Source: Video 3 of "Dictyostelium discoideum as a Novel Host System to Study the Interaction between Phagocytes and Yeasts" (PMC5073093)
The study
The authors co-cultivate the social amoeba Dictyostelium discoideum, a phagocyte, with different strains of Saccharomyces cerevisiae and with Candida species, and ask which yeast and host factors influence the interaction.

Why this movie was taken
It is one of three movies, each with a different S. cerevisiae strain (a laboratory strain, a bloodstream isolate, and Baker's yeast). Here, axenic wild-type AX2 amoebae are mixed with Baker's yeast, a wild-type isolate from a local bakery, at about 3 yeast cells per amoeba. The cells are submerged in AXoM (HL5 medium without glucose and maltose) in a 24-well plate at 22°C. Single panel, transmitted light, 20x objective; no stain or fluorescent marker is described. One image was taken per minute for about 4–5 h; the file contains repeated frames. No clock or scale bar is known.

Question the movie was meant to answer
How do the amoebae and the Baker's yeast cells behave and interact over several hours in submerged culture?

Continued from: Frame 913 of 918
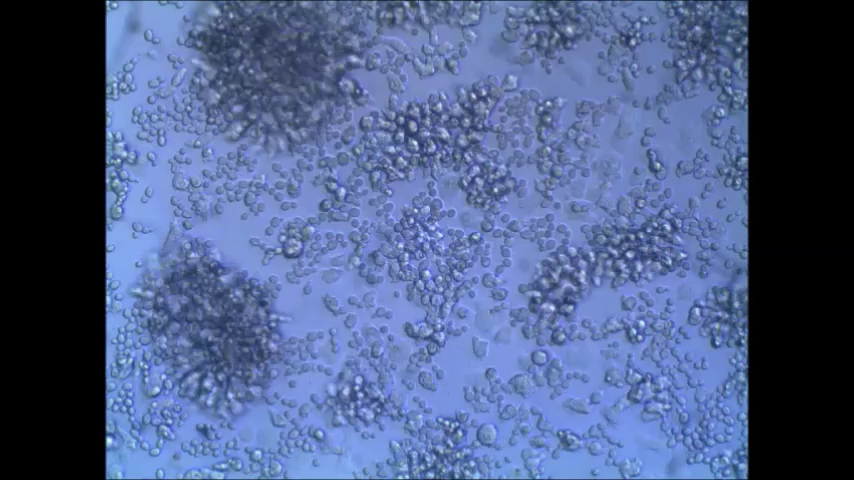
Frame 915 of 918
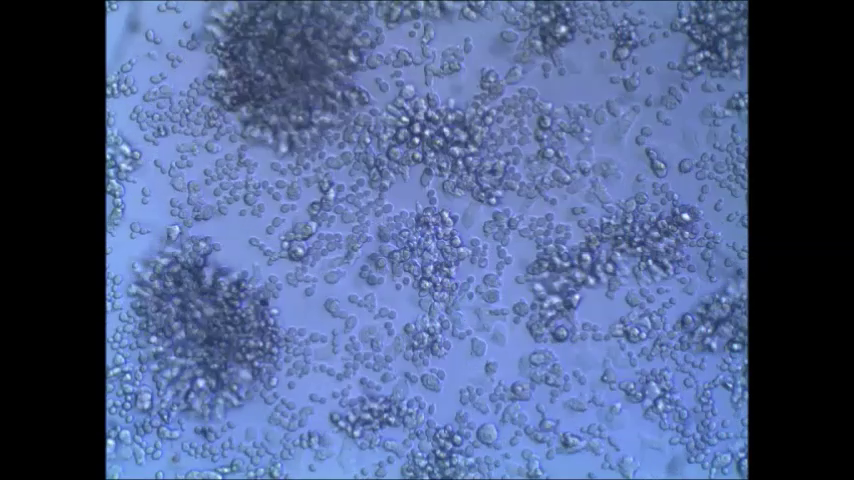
The amoebae visibly rework the clumps in about a minute, while the unbound yeast beside them hardly move. Next to the left heap, the short chains and flat groups of ovals keep nearly the same arrangement, and the heap's inner edge stays put. Flow would have carried the loose yeast first, so this is close-range support for amoeboid traction.

At the heap's upper tip, a thin, spread cell is replaced by a compact, bright one still joined to the heap, probably an amoeba that let go of the plastic and drew itself in. A slender projection on the inner edge also disappears. The heap itself looks slightly looser, so the tightening I described has not continued.

Just inward of the heap, a grape-like knot opens into two larger bodies, one with a ringed inclusion, while a yeast chain stays attached. This may be an amoeba containing a yeast, but a vacuole or overlap is equally possible; no cup closure is visible.

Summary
Dictyostelium amoebae and Baker's yeast form sticky mixed aggregates that are repeatedly built and torn apart, yet grow fewer and larger overall. Amoebae probably supply the traction; amoeba-yeast, and perhaps yeast-yeast and amoeba-amoeba, adhesion holds the cells together. The file holds 245 distinct images, about 4 h at one per minute if recording was continuous.

At the start, both populations lie mostly scattered in one layer. By about 30 minutes (frame 119) they gather into knots, and by about 1 h (frame 235) into piles several cells deep. From then to about 3 h 20 min, knots merge, stretch, split and re-form within minutes, and heaps move in different directions, which argues against bulk drift. Dense patches nevertheless expand from roughly a tenth of the field to about a third. Even large heaps can loosen, though one also slips partly out of view (frames 417–507).

Just before frame 755 the arrangement changes abruptly, probably because the field moved or recording paused, so earlier and later heaps cannot be linked. Afterwards the cycle continues, ending with two thick, bristle-edged heaps (frame 915) among abundant free yeast. Some amoebae contain or overlie round bodies, and one appears to curl around a yeast-like body (frames 739–747), but no sealed engulfment can be followed.

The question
The movie answers this partly. It shows clearly that the amoebae and Baker's yeast associate quickly and extensively, first as knots and then as large, mobile heaps (frames 1, 119, 235, 417 and 647). It also shows that these groups are reversible (frames 647–747) and that many yeast remain outside amoebae to the end (frame 915).

It does not establish how many yeast are swallowed, killed, digested or released. Axenic amoebae are known to ingest yeast readily (PMC4374526), so hidden uptake is plausible. Small ovals look more numerous late, many in pairs, so budding over hours is plausible, but settling, shedding, transport, stacking and the break before frame 755 prevent a count. In the two companion strain movies I see only small clumps in one and abundant free yeast without thick heaps in the other. Heaps this large may therefore depend on the strain, but cell densities also differ and one movie per strain cannot rank them.

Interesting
1. Aggregates open and close within minutes (frames 699–747). This could be a tug-of-war between amoeboid pulling and weak adhesion. I am confident of the cycling, less so of the cause. Test it with separately labelled species, an actin inhibitor, and yeast lacking flocculins such as Flo11.

2. Flat patches of ovals stay nearly unchanged beside active heaps (frames 647, 819 and 915). They could be budding microcolonies, shed yeast, or yeast that amoebae bind poorly. The patches are clear; their origin is uncertain. Mixing two yeast colours would show whether each patch is clonal, and a yeast-only well would measure growth.

3. One amoeba touches yeast-like bodies for about five minutes before its edge curves around the bright one and it rounds up (frames 721–747), then small bodies bulge at its rim (frame 751). This may be a delayed or stalled cup; the neck of a budded yeast could be one obstacle, since Dictyostelium responds to concave necks in two-lobed particles (PMC3022777). Confidence is low, from one case without a marker. Late heaps also carry outward-pointing elongated cells (frames 913–915); confidence is moderate that these are amoebae. Confocal imaging with an actin reporter in amoebae and pH-sensitive dye on yeast would separate binding, cup formation and acidified phagosomes.

